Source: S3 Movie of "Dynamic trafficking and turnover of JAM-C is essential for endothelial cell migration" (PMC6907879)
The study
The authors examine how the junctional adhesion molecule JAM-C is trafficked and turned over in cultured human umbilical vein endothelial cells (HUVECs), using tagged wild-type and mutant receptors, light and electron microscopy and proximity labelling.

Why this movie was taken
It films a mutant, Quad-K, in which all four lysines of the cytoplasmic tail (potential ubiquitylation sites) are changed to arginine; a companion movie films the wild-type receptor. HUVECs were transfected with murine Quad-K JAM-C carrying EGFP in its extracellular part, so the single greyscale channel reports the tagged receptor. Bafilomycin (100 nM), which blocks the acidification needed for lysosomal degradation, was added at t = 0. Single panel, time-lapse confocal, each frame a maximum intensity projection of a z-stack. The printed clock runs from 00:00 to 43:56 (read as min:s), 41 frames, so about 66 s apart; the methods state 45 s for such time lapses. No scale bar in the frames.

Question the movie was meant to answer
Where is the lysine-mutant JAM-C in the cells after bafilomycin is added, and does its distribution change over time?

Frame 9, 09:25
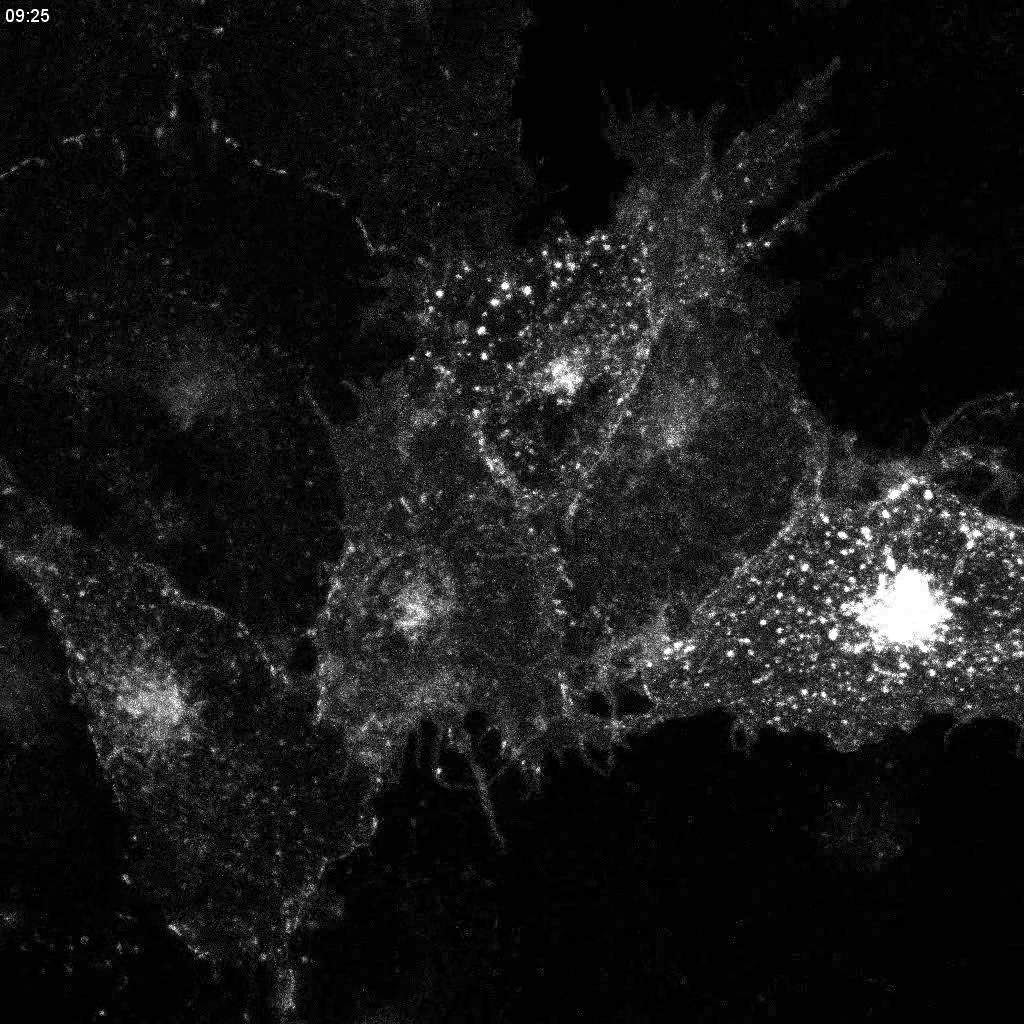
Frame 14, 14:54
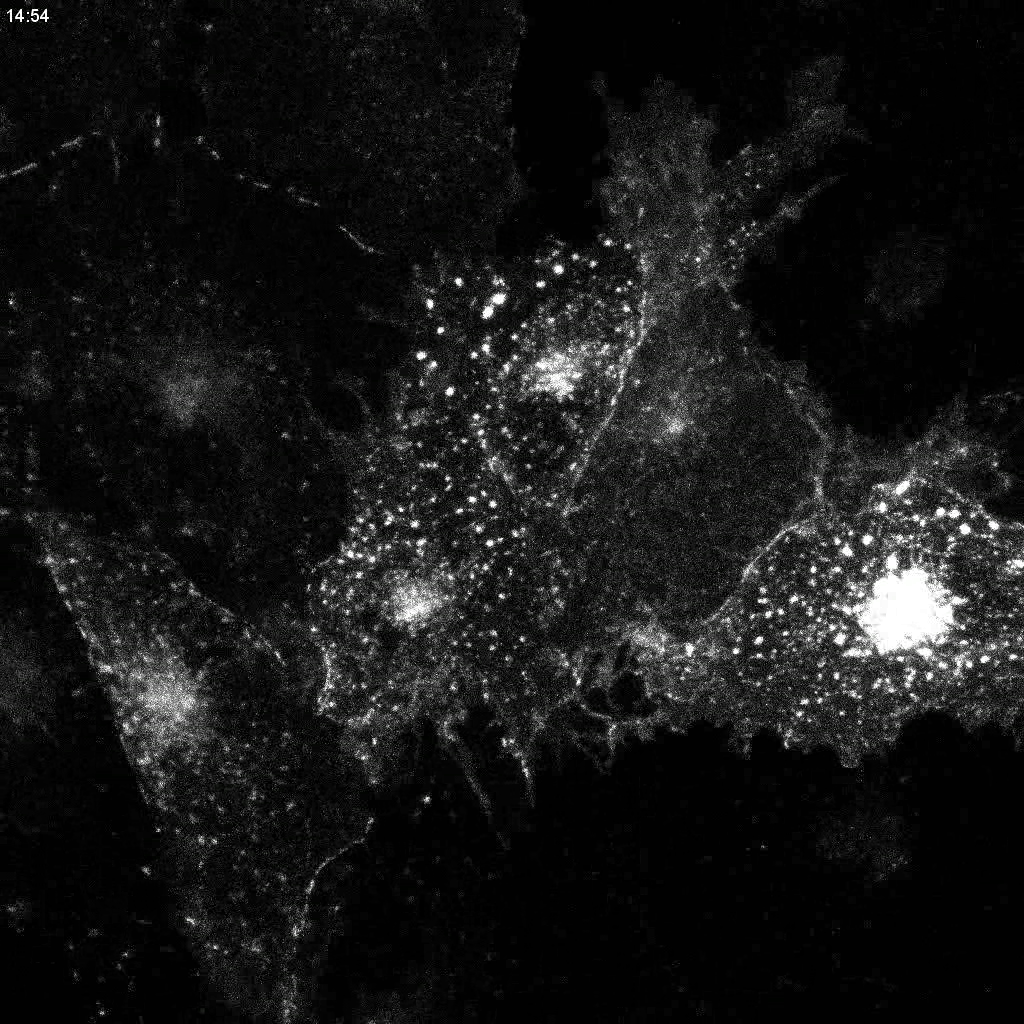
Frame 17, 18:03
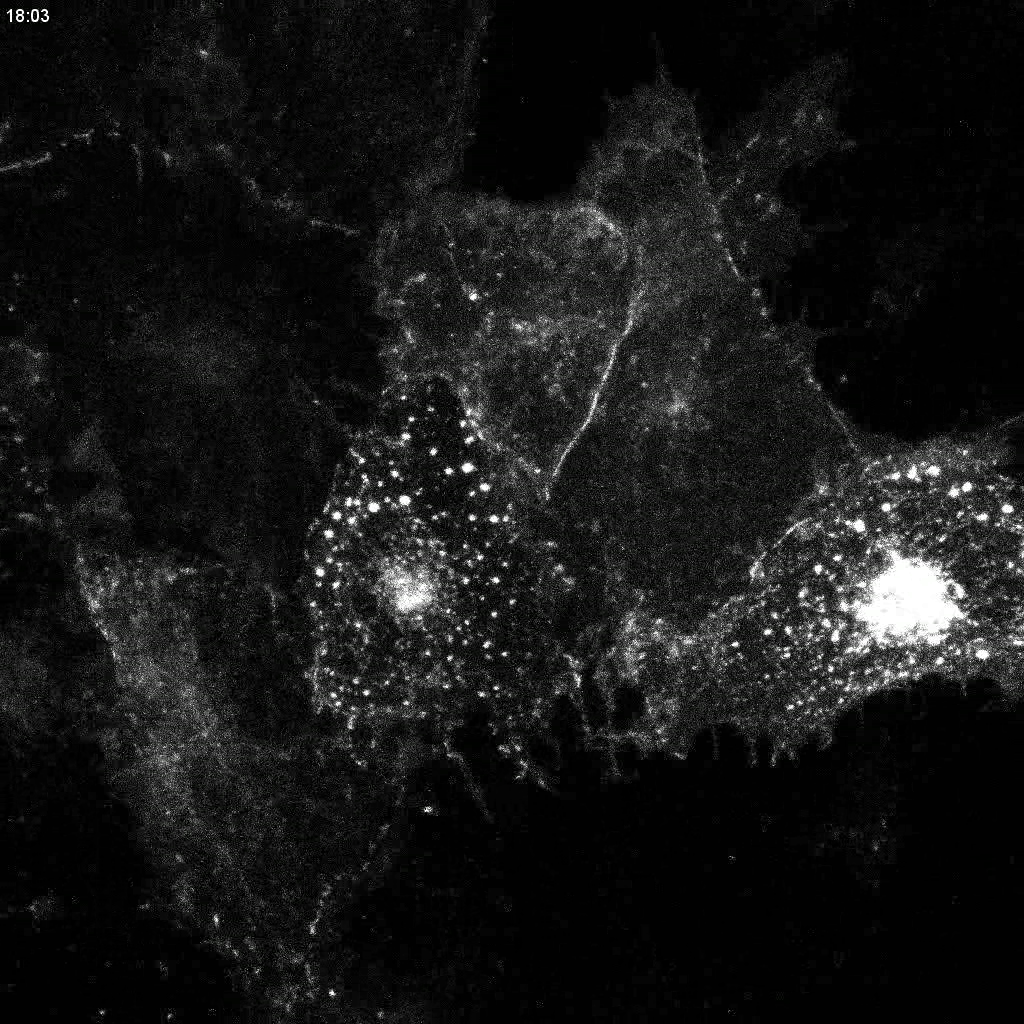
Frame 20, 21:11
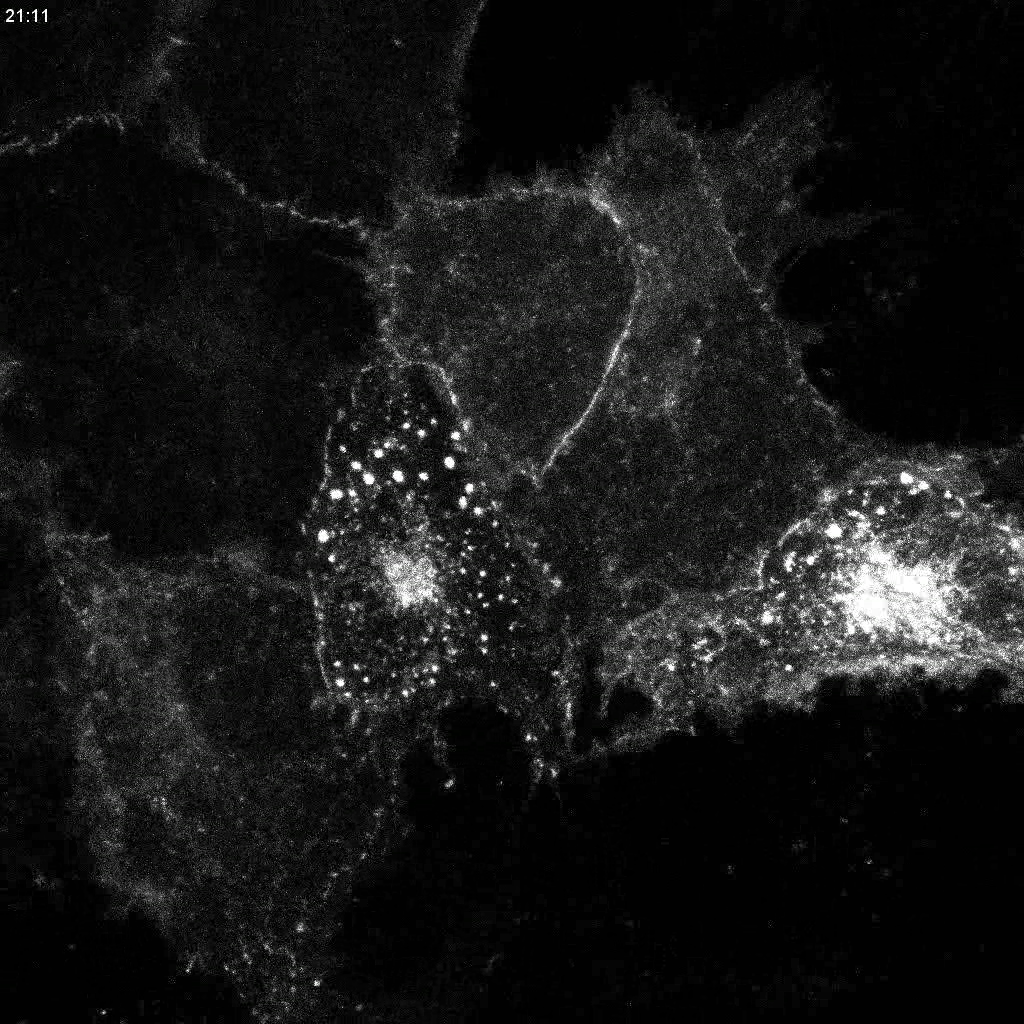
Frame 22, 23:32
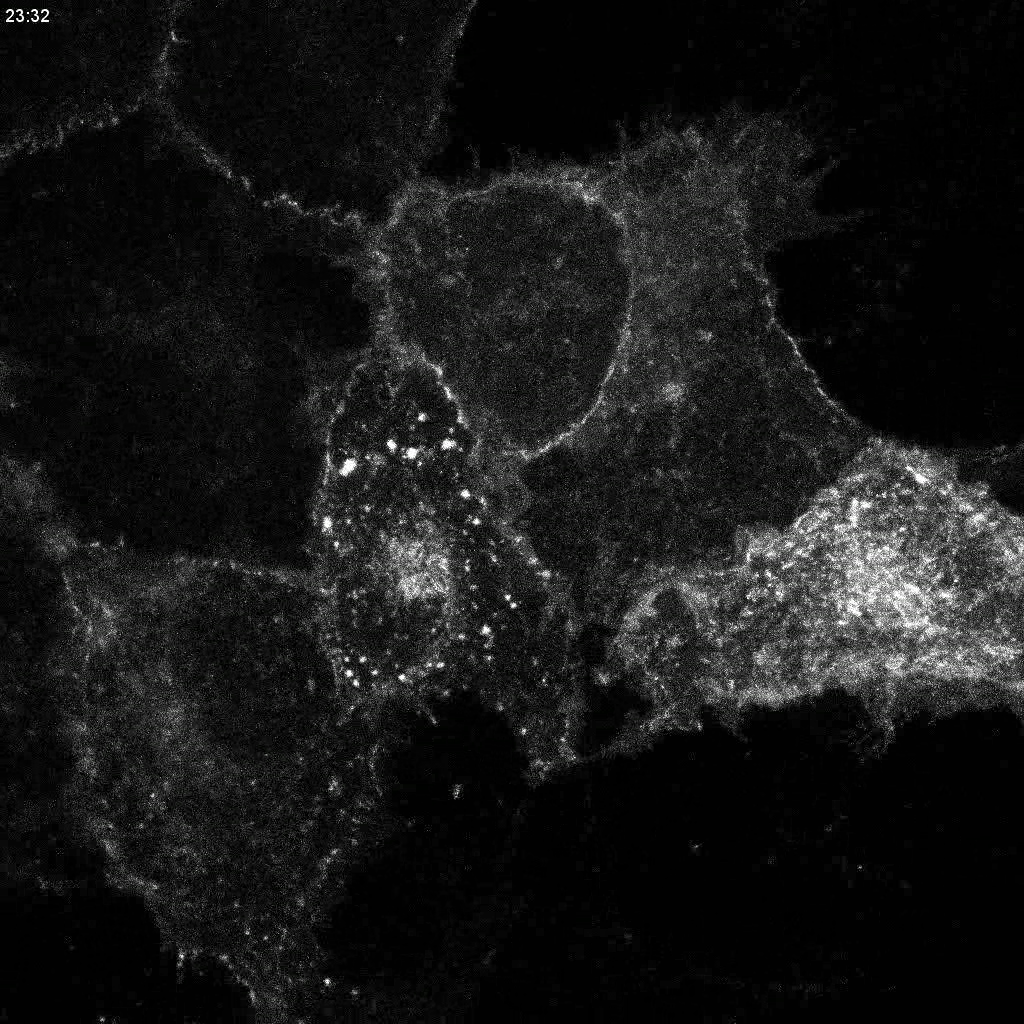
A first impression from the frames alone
Quad-K passes through a staggered, reversible vesicle phase in individual endothelial cells despite continuous bafilomycin. Seen: the V cell fills with large round vesicles from about 07:03 and is empty by 18:03. The cell touching it below fills from 12:33 and empties by 25:53. The brightest cell has puncta from 01:34 and loses its large vesicles by 23:32. Known: bafilomycin should retain receptor that is on the lysosomal route and oppose EGFP quenching, so lysosomal loss is a poor explanation for emptying. Inference: each cell may store receptor in endosomes and then return it to the surface in a switch-like way over a few minutes. The background predicts either steady accumulation or none, and the companion wild-type film as described in the notes shows accumulation without emptying. One field, and dequenching could exaggerate the filling.

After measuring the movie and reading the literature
Receptor vesicles fill, then vanish, cell by cell
In blood-vessel cells given a lysosome-blocking drug, a receptor that cannot be ubiquitylated gathers into vesicles that then largely vanish within minutes, at a different time in each cell; the source paper already plots this, and the vesicles' destination is inferred.

Ubiquitin on a receptor's tail can send it to the lysosome. This film follows JAM-C with every tail lysine removed while bafilomycin blocks lysosomal acidification. The first reader saw each cell fill with vesicles and then empty on its own schedule.

What could not be tested comes first: there is no surface-only label, endosome marker, vehicle-treated Quad-K film or second Quad-K field. One test went against the reading: after emptying, only 1 of 4 measured edges brightens.

The vesicle phase itself is real. Spot number rises and falls in 4 of 6 measured cells, strongly in two: 20 to 50 to 5.7 in the V cell and 41 to 98 to 27 below it. The dim cell is weak, the bright cell mainly loses vesicles, and the middle cell never fills. Neighbours pass half-loss about six minutes apart, so focus or display scaling cannot explain it. Emptying is not final: small spots partly return in V, elongated and dim cells.

Much of the signal seems to move rather than vanish. Diffuse signal dips and recovers in three cells. Projected signal is steady around the elongated cell, but falls about 12% around V and lower and rises around the bright cell. Maximum projection and saturation limit this. No rise accompanies filling in the V and lower box, so dequenching is at most a contributor.

In wild-type cells given the same drug, 0 of 7 show a collective emptying. At the stricter threshold all seven end at or above their starting count; at the looser one, one falls and one is flat.

The best explanation remains entry into endosomes followed by return, probably to the surface. The route, and ubiquitin loss as its cause, are inferred. The authors also presume recycling from indirect evidence. A stress release of the whole membrane system is a serious rival.

The paper already has the result. Fig 5E plots staggered rises and falls for individual cells from this movie and shows the same cell emptied at 25:53. The text says Quad-K cycles between endocytic structures and the surface, and reviewers were told it moves en masse inward and returns.

What I did not find discussed is that the juxtanuclear store is lost with the vesicles in 4 of 4 timed cells, without a comparable credible drop in wild type. That is a hint from one field, not a finding about Quad-K cells in general. Ubiquitin as a lysosomal sorting signal is known for GABA-B receptors. The observation is sound, but it is the paper's own result, so it scores low.

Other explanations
1. A stress response of the whole membrane system (drug, light or medium change) releasing endosomes and juxtanuclear store together: about 30%, may combine with the best explanation. For: juxtanuclear patch collapses with the vesicles in 4 of 4 timed cells and cells spread. Against: 0 of 7 wild-type cells do it in the same drug; one clashing wild-type reading (topL, drop 0.54) fluctuates between 47 and 125 as the bright neighbour enters its window. Untested: vehicle Quad-K.
2. EGFP dequenching as the main cause of filling: about 10%. Against: projected signal in V+lower does not rise during filling (39.5 -> 38.3); cannot explain emptying.
3. Redistribution into the ER: about 10-15%, raised because most edges failed to brighten. No ER network or nuclear envelope is evident by eye; no ER marker.
4. Lysosomal loss or bleaching: under 5% as main cause; a few minutes, cell by cell, with diffuse recovery. A slow 12% fall in V+lower may be bleaching.
5. Focus or z-range loss: under 5%; neighbours switch about 6 min apart.

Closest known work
PMC6907879 (opened, source paper): same movie, same per-cell curves, same reading. Left over: only the juxtanuclear collapse and its co-timing, not discussed in passages read though visible in the Fig 5E stills.
PMC5076837 (opened, selected passages): Lys-63 ubiquitination is the lysosomal sorting signal for GABA-B receptors; same principle, but in neurons, and no fill-and-empty episode in passages read.
PMC12563051 (opened, selected passages): bafilomycin affects EGFR endocytosis differently in MSC and HeLa cells; no such episode in passages read.
PMC11387630 (abstract only): lysine-mutant VE-cadherin blocks histamine-induced endocytosis in HUVEC; differs, as Quad-K appears to internalise.
PMC10667805 (abstract only): calcium-triggered exocytosis of early endosomes after membrane injury; bears on the stress rival.

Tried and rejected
Edge brightening, which I first claimed by eye, was measured and holds at 1 of 4 edges, so it was withdrawn as general support. Signal conservation holds well in one box and imperfectly in two. Focus, splicing, bleaching and scaling were checked. The sigmoid fit for the V juxtanuclear fall was singular and the middle-cell fit slow (11.7 min); raw values or no timing are used. Global wild-type counts include ruffles and noise and were replaced by 7 cell windows. A check gave no output and was rerun. Seven searches, not eight as I wrote before, found no separate report.

